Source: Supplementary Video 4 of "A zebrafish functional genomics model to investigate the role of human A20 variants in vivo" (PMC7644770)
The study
The authors make zebrafish lacking A20 (tnfaip3), a regulator of NF-κB signalling, compare inflammation and immune cells between genotypes, and use the fish to test human A20 variants.

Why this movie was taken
It accompanies tracking of single macrophages in unchallenged, live fish about 1 week old, anaesthetised and embedded in agarose. It is a two-photon z-stack time-lapse (3 µm steps) rendered in 3-D. The legend gives an A20+/+ (wild-type) double reporter: mpeg1.1:RFP marks macrophages, NF-κB:EGFP reports NF-κB activity. The main text describes single mpeg1.1:RFP fish for tracking, so the reporter combination is somewhat unsure. The red line is the track of one macrophage. The legend calls that cell yellow, but the frames seen are red, blue and pink; the blue channel is not explained for this movie (collagen second harmonic is shown in another video). The recording is looped, with changes of viewpoint and of overlaid or single channels. Printed clock: 0 to about 14.5 min. Scale bar 20 µm.

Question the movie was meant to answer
How, if at all, do individual macrophages move in the resting fish over about 15 min?

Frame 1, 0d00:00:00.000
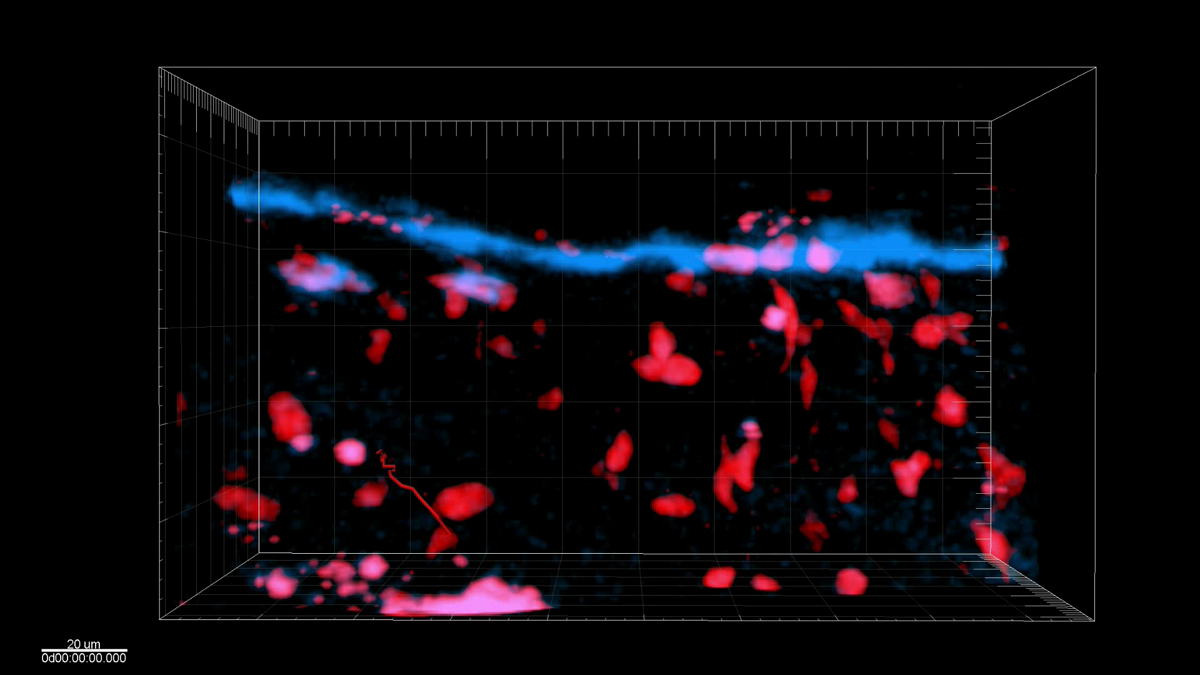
In the resting larva, macrophages live scattered through the tissue, where they sample their surroundings, engulf debris and act as early sensors of damage or infection. The mpeg1.1:RFP reporter shows many separate cell bodies here, some rounded, others spindle-shaped or lobed. These shapes suggest a mix of compact cells and cells stretched along or between tissue structures, though one time point cannot show which are moving. Most lie to one side of a continuous sheet in the second channel, which is probably fibrillar collagen beneath the skin seen by second harmonic. A few bodies overlap that sheet, and some carry both signals. That could mean contact with matrix, NF-κB reporter activity or autofluorescence, so I would not read it as NF-κB activation.

Macrophages crawl by pushing out actin-rich protrusions and contracting the cell rear. In wild-type cells, A20 restrains NF-κB signalling, so this unchallenged fish gives the baseline against which A20-deficient macrophages can be judged. The question is how much a single cell moves in about 15 minutes. The track is already drawn at time zero, so it previews a path of roughly 25 µm in projection, part nearly straight and part kinked. No movement has yet been seen.

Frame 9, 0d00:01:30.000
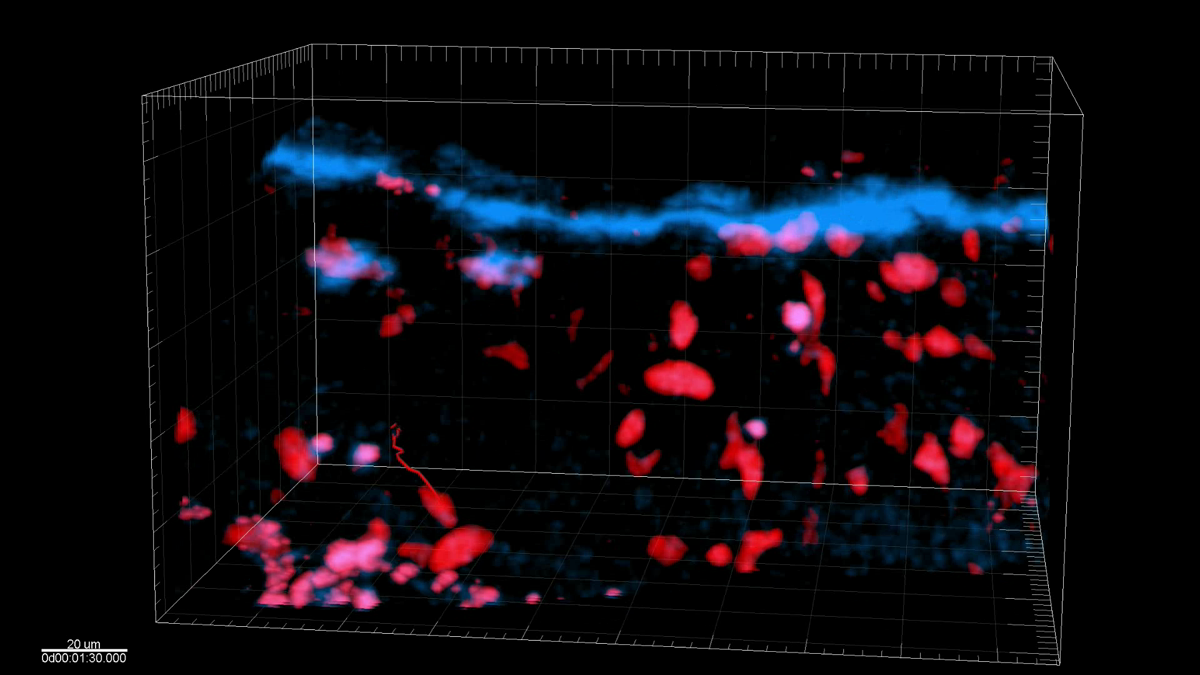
The tracked macrophage sets off within these 90 seconds, while the tissue around it shifts as a whole. At time zero it is a small triangular body at the straight end of the path. By 1 min it shows on the line beside a large oval neighbour, and by 1.5 min its elongated body lies along the line, centred about 6 µm from the end. The straight stretch is therefore its first leg, with the kinks to come, and its alignment fits a polarised cell.

The viewpoint turns after the first 30 seconds, but rotation is not the whole change. Sheet, macrophages and double-signal bodies all shift the same way, away from the sheet side, by about 3 µm near the sheet and 5 µm or more deeper in, and most of the large double-signal patch leaves the volume. The fish is probably settling in its mount. The tracked macrophage goes the opposite way, so its advance is its own.

Most other macrophages keep their places among their neighbours while remodelling, as if probing. One forked macrophage beneath the sheet draws in to a compact body, then becomes lobed again, which withdrawal and re-extension of actin-driven protrusions could do in tens of seconds. The new angle also separates a seemingly three-lobed cluster into two cells.

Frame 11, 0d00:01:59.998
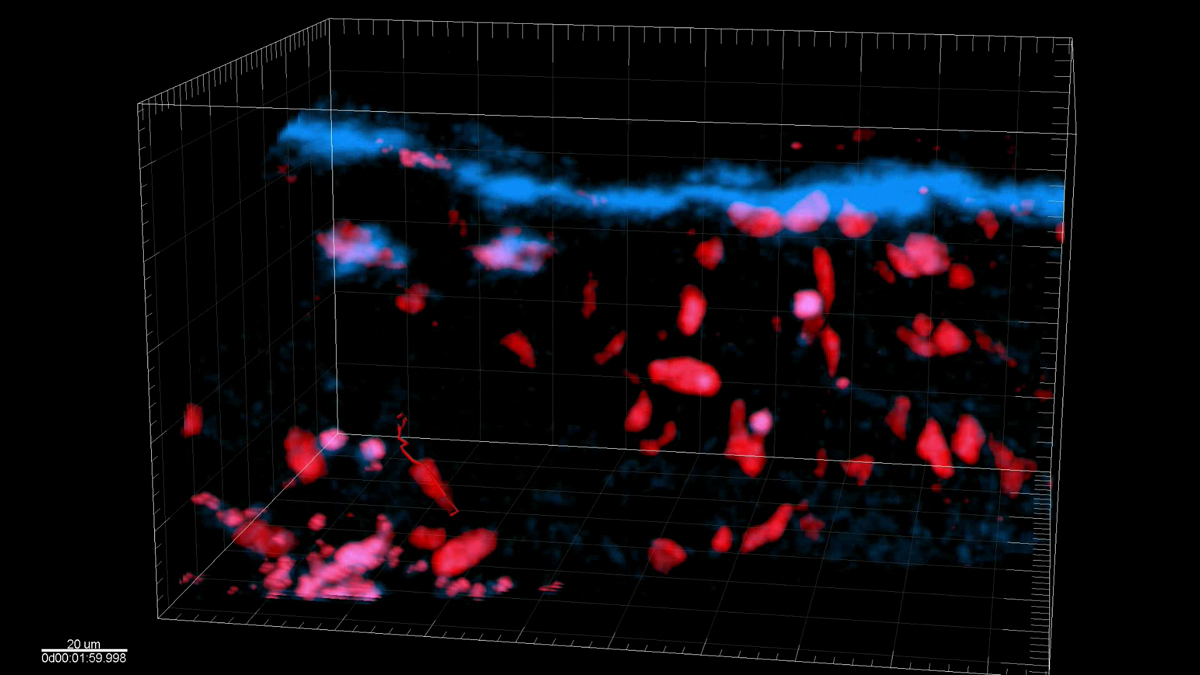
The tracked macrophage is now crawling. Before the viewpoint turns again, its body shifts a few micrometres up the path toward the kinks, uncovering the straight end of the line at its rear, while the cells under the sheet and the large oval cell keep their places. This confirms the straight stretch as the first leg. The cell is blunt ahead and tapered behind, a polarised shape consistent with actin pushing the front forward and myosin drawing in the rear, though neither is labelled here.

Most neighbours stay put but reshape. Deep in the volume, a compact, lobed macrophage stretches into a long, oblique band, and a small rounded one becomes triangular with a side protrusion. These changes look like probing from a fixed position, so resting macrophages differ in behaviour: one travels while others search locally.

The double-signal bodies clustered near the tracked cell also rearrange, but their fragmented, striped look suggests motion during scanning or autofluorescence as much as cell movement.

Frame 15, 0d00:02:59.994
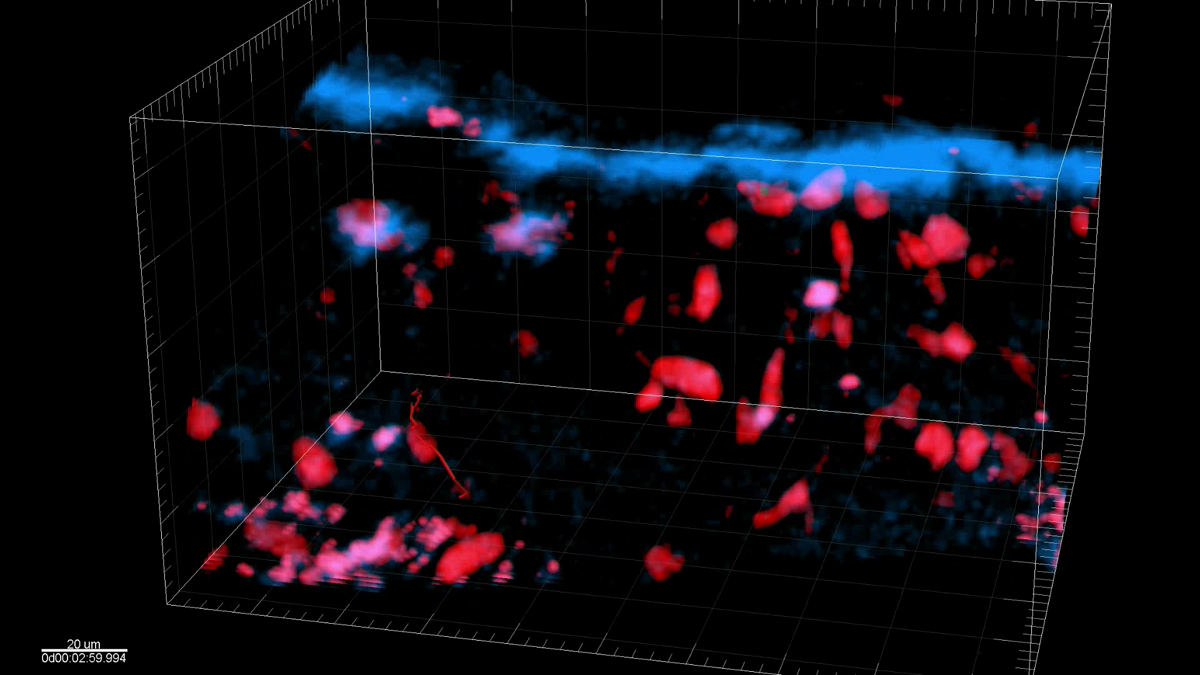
The tracked macrophage keeps crawling and nearly finishes the straight leg. Over this minute its body advances roughly 6 µm along the path in projection, most of it in the first 30 seconds, and leaves most of the straight line bare behind it apart from a small dim piece at its start. The cell now sits just short of the kinks. It also changes from a long, tapered shape to a more compact one, so the rear has been drawn in as the body moved forward, probably by actomyosin contraction. The slower second half may mean it is pausing before turning, though the tilting view makes speeds approximate.

The two double-signal bodies beside its route and the large oval macrophage hold their places, and the field as a whole shifts by no more than about a micrometre in either half-minute, so tissue drift does not explain the advance. Deeper in the volume, the macrophage that had stretched into an oblique band shortens again into a thicker, forked form. That supports local extension and retraction without clear travel. Several other cells seem to touch or separate, but the changing angle explains this better than new contacts.

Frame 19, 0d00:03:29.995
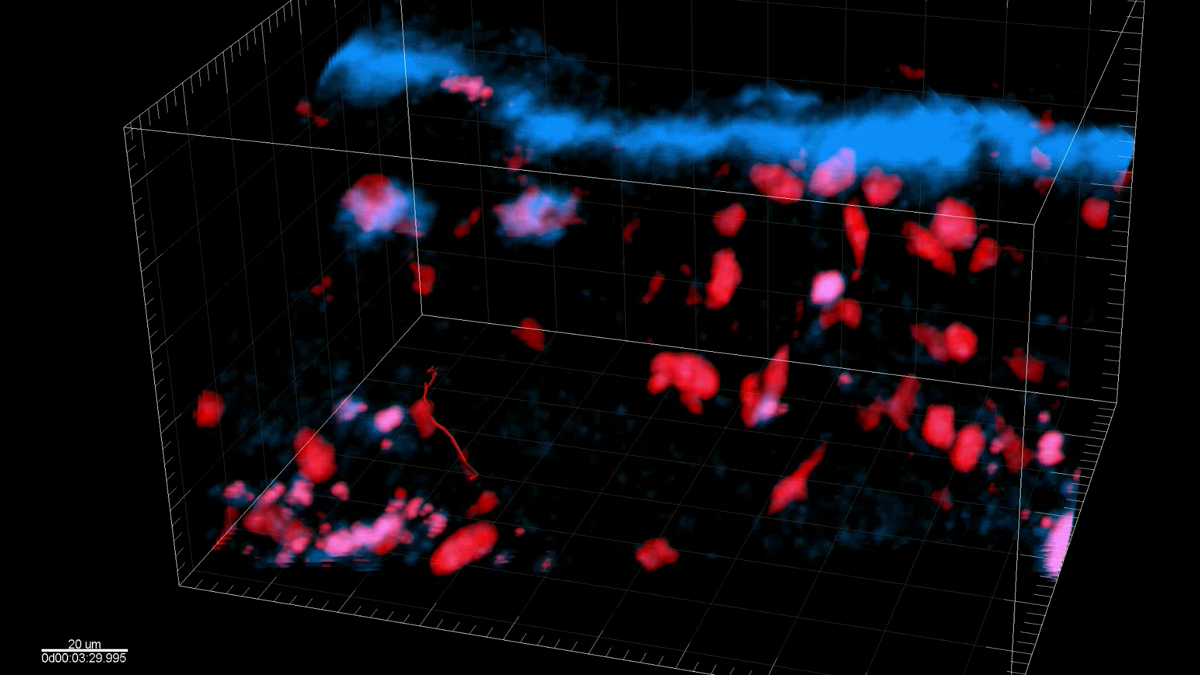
The tracked macrophage appears to be pausing at the bend, pulling in its rear rather than advancing. Its front stays close to the start of the kinks while its tail retracts by about 2 µm, leaving a smaller, compact body and almost the whole straight leg bare. This strengthens the earlier suggestion of a pause before turning. The cell is probably contracting its rear and rebuilding its actin front in a new direction, although a change in its tilt could also make it look smaller.

Its neighbours stay in place but some remodel strongly. The deep forked macrophage becomes a spindle with a long, tapered process, its second visible stretch after the earlier shortening, so up to now this cell has probed repeatedly from one site. The large central macrophage keeps its oval body; two small lobes just beneath it, either protrusions or touching cells, make the group look like an arch. The cell beside it opens into a fork.

The striped double-signal patch at the edge of the volume becomes one bright body. Cells across the field shift together by about 1.5-2 µm away from that edge at the same moment, so the tissue probably carried this body into the volume and it need not have moved itself. Its identity and NF-κB state remain unclear.

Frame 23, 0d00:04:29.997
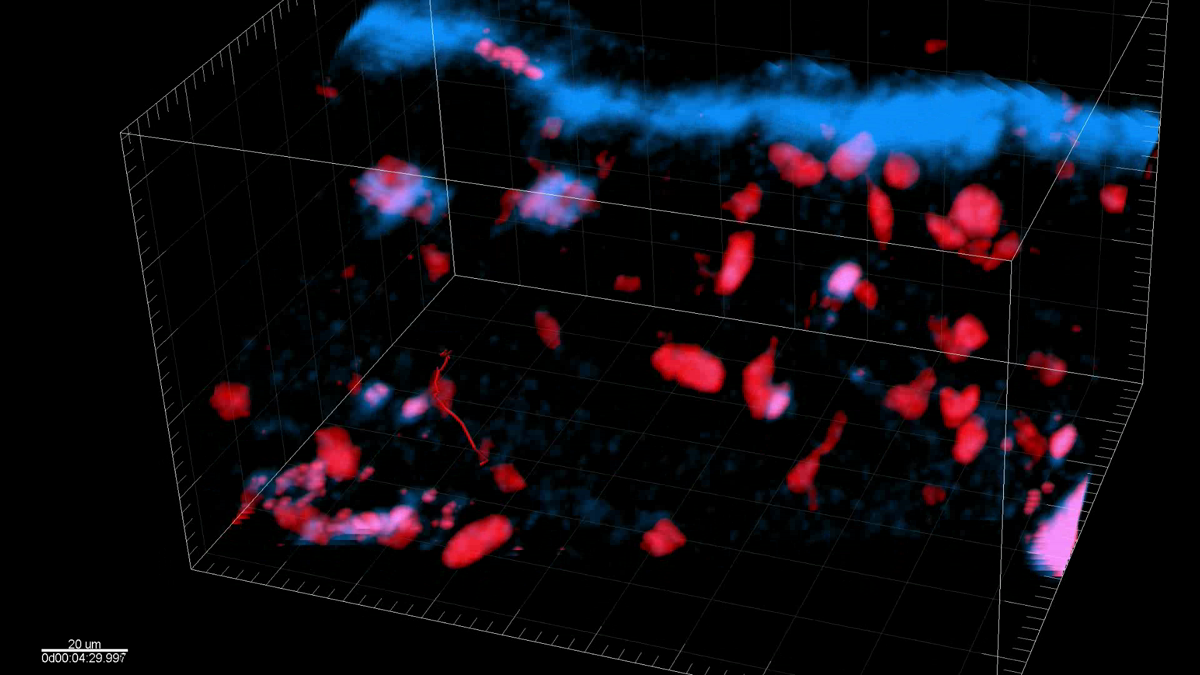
The tracked macrophage stays at the bend, so its pause now lasts about a minute or more. Its small body moves only slightly across the line beside the first kink, within what the turning view could produce, and the kinked leg lies ahead untravelled. It may be probing for a new direction or held by local adhesion or confinement; neither can be seen.

Resting neighbours keep reshaping in place. The fork beside the large central macrophage closes into one tapered body. The large cell itself stays oval, and the lobes beneath it pass behind it as the view tilts, so the arch was overlap and no bending of this cell is shown. The deep spindle gathers its body at one end, leaving a long thin process, as though bulk and protrusion are controlled separately. Near the start of the track, a small macrophage swells toward the vacated path, with a separate fragment lying there, possibly a protrusion with a neck too thin to resolve.

The bright double-signal body at the edge enlarges, but it is cut by the volume boundary, so entry and rotation cannot be separated.

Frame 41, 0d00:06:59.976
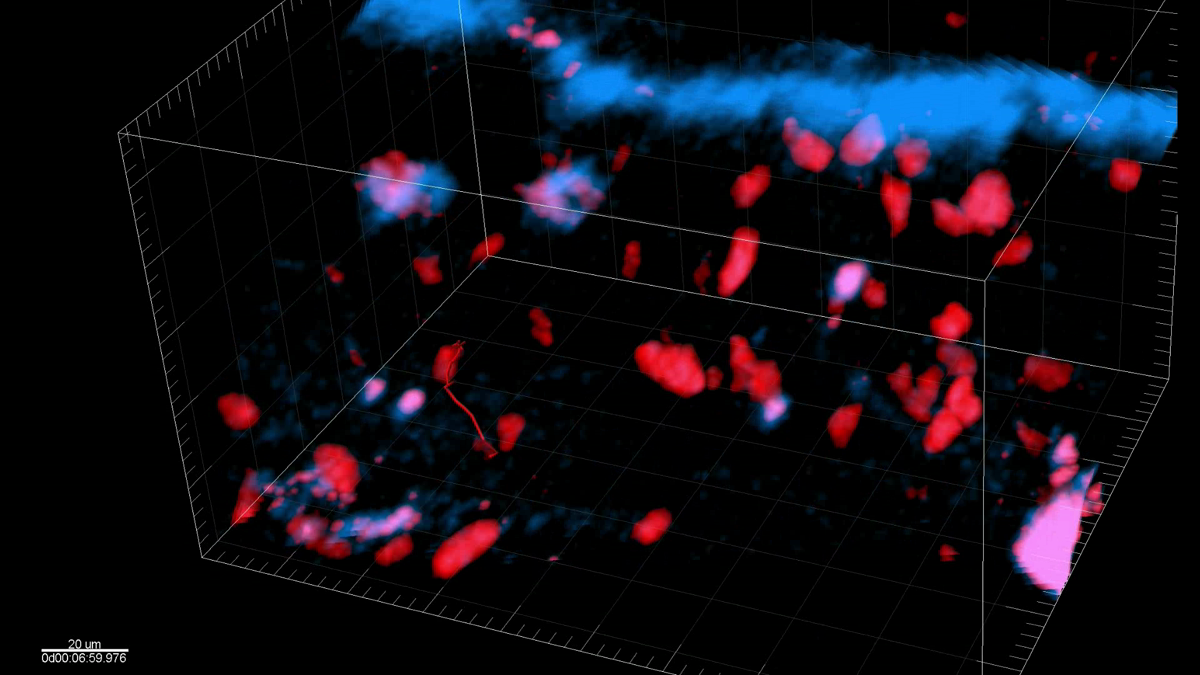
The tracked macrophage has ended its pause and started the kinked leg. By 6 min it has left the bend and lies roughly 5 µm farther along the track in projection, becoming longer again as it lies along the line, and then it halts there until 7 min. Renewed front protrusion has probably given it a new direction. The nearly stationary double-signal pair beside it argues against tissue drift.

It is not the only traveller. Within the first 30 seconds the deep spindle shifts its bulk from one end of its long process to the other, leaving a thin tail that then shrinks away. It ends compact, about 15 µm from its old site. Its process therefore led a rapid body transfer, presumably by rear contraction. The small macrophage near the track start also elongates, then shifts about 10 µm past it, though the turning view adds uncertainty.

Others mostly reshape in place: the tapered cell beside the large oval one becomes multilobed, and a deep triangular one splits into patchy branches.

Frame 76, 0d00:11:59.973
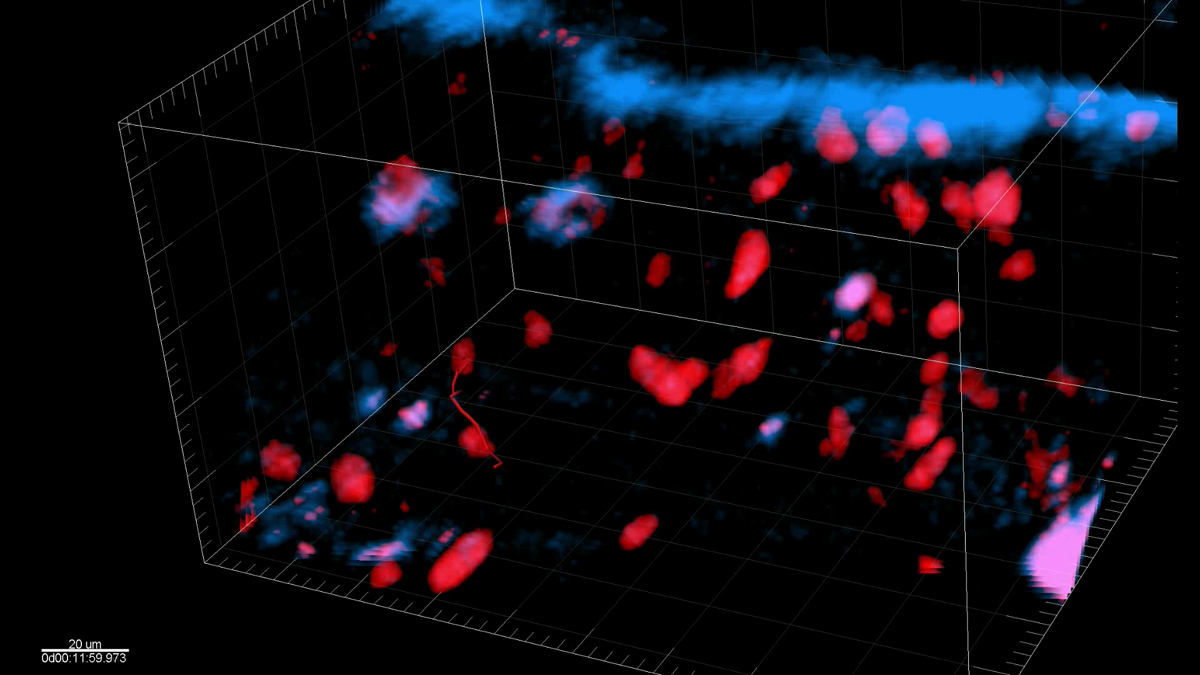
The tracked macrophage has slowed almost to rest. It gains only about 4 µm along the kinked leg in five minutes, mostly in one short step between about 8 and 9 min with stillness before and after, and ends near the end of the drawn path; earlier it covered roughly 7 µm in its fastest minute. Resting migration here is therefore intermittent, perhaps because the actin front repeatedly loses and regains its direction.

Other macrophages travel now. One at the near edge moves about 10-12 µm toward a rounded neighbour that largely holds its place, too far for the slight view change to explain. The small macrophage near the track start turns back and comes to overlie the vacated straight leg in projection. It may be using the same tissue gap, but depth is uncertain and following a trail is not shown.

The multilobed cell beside the large central macrophage gathers into a tapered body. A rounded lobe stands out at the side of the large oval cell, so the two together look like an arch; it may be a protrusion or a touching neighbour. The deep cluster rearranges into narrower, aligned bodies, but overlap prevents confident tracing of individual cells.

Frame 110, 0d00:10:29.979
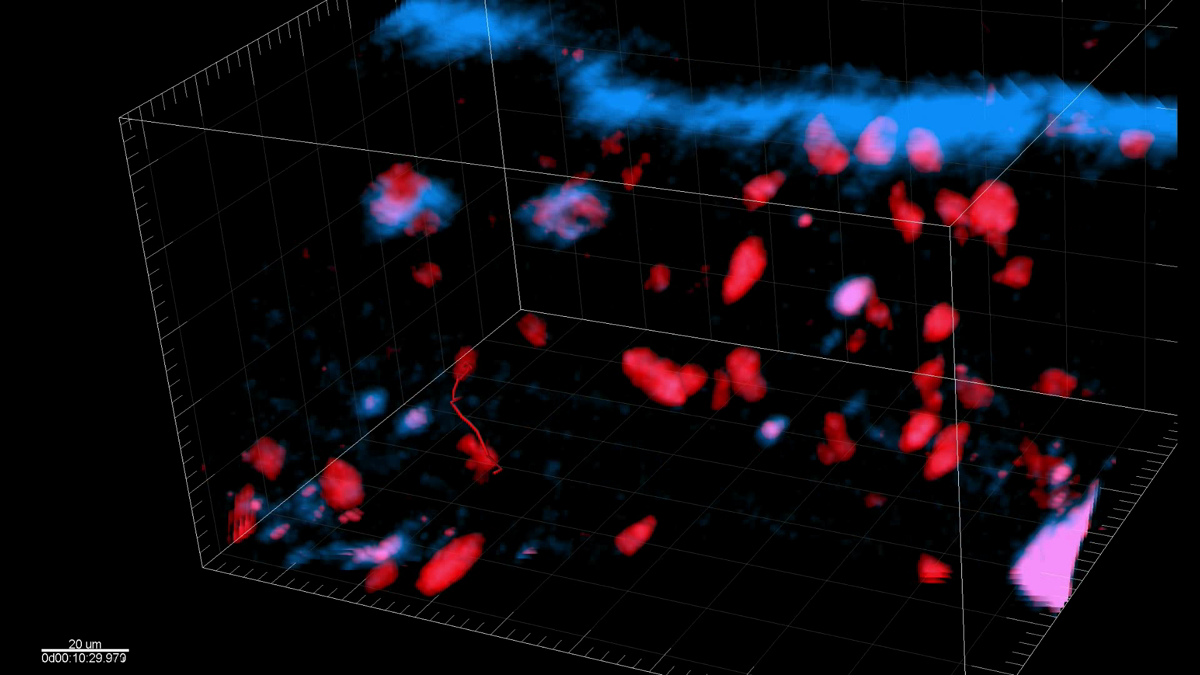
The tracked macrophage ends its recorded path almost at rest. From 12 to about 14.5 min it stays at the end of the kinked leg while others continue to reshape. The recording then returns to 10.5 min, so this frame fills an earlier gap and shows no cell reversing. Already the tracked cell lies near the path's end, so its last short step was over by then and it stays parked for at least the final four minutes.

The small macrophage had also turned back onto the straight leg by 10.5 min, lobed here and compact by 12 min, and it then stays on or just beside it. The near-edge cell closes only a few more micrometres on its rounded neighbour.

By 13.5-14.5 min the round lobe at the side of the large central macrophage stands apart from it as a separate-looking body. It may be a lobe on an unresolved neck or a second cell that had been touching; the large cell itself keeps its oval body.

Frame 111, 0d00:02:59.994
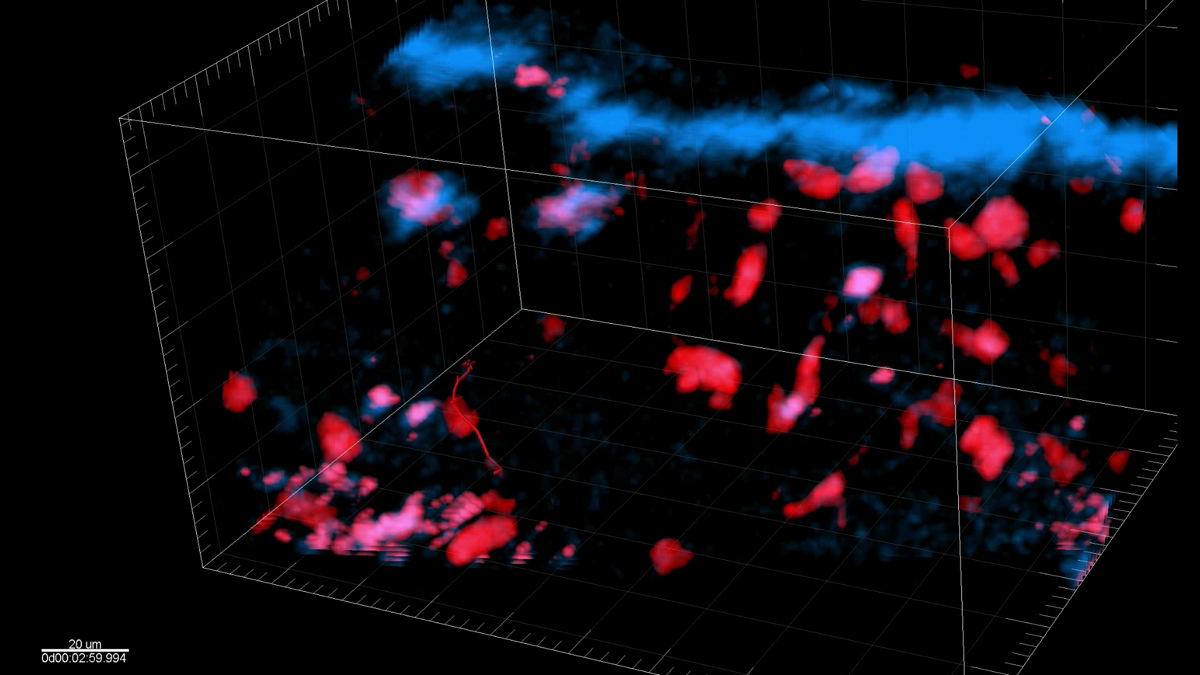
No macrophage has crawled backward here: the recording has looped to 3 min. Seen from nearly the same angle as 10.5 min, the scene separates real travel from rotation. The tracked macrophage sits just short of the bend at 3 min and near the path's end at 10.5 min, about 12 µm apart in projection, while the double-signal pair beside it differs by only 2-3 µm. That supports active migration over tissue drift. The straight leg is almost bare at 3 min, so the small macrophage lying there at 10.5 min arrived later.

Macrophages under the probable collagen sheet occupy almost the same sites at both times but change outline, fitting residents that probe locally. The large central macrophage already has lobes beneath it and its neighbour is elongated and forked at 3 min.

The double-signal edge body is only a striped patch at 3 min, so its later enlargement is not merely rotation. A small shift of the tissue into the volume is the simplest explanation, since the whole field moves together when it appears.

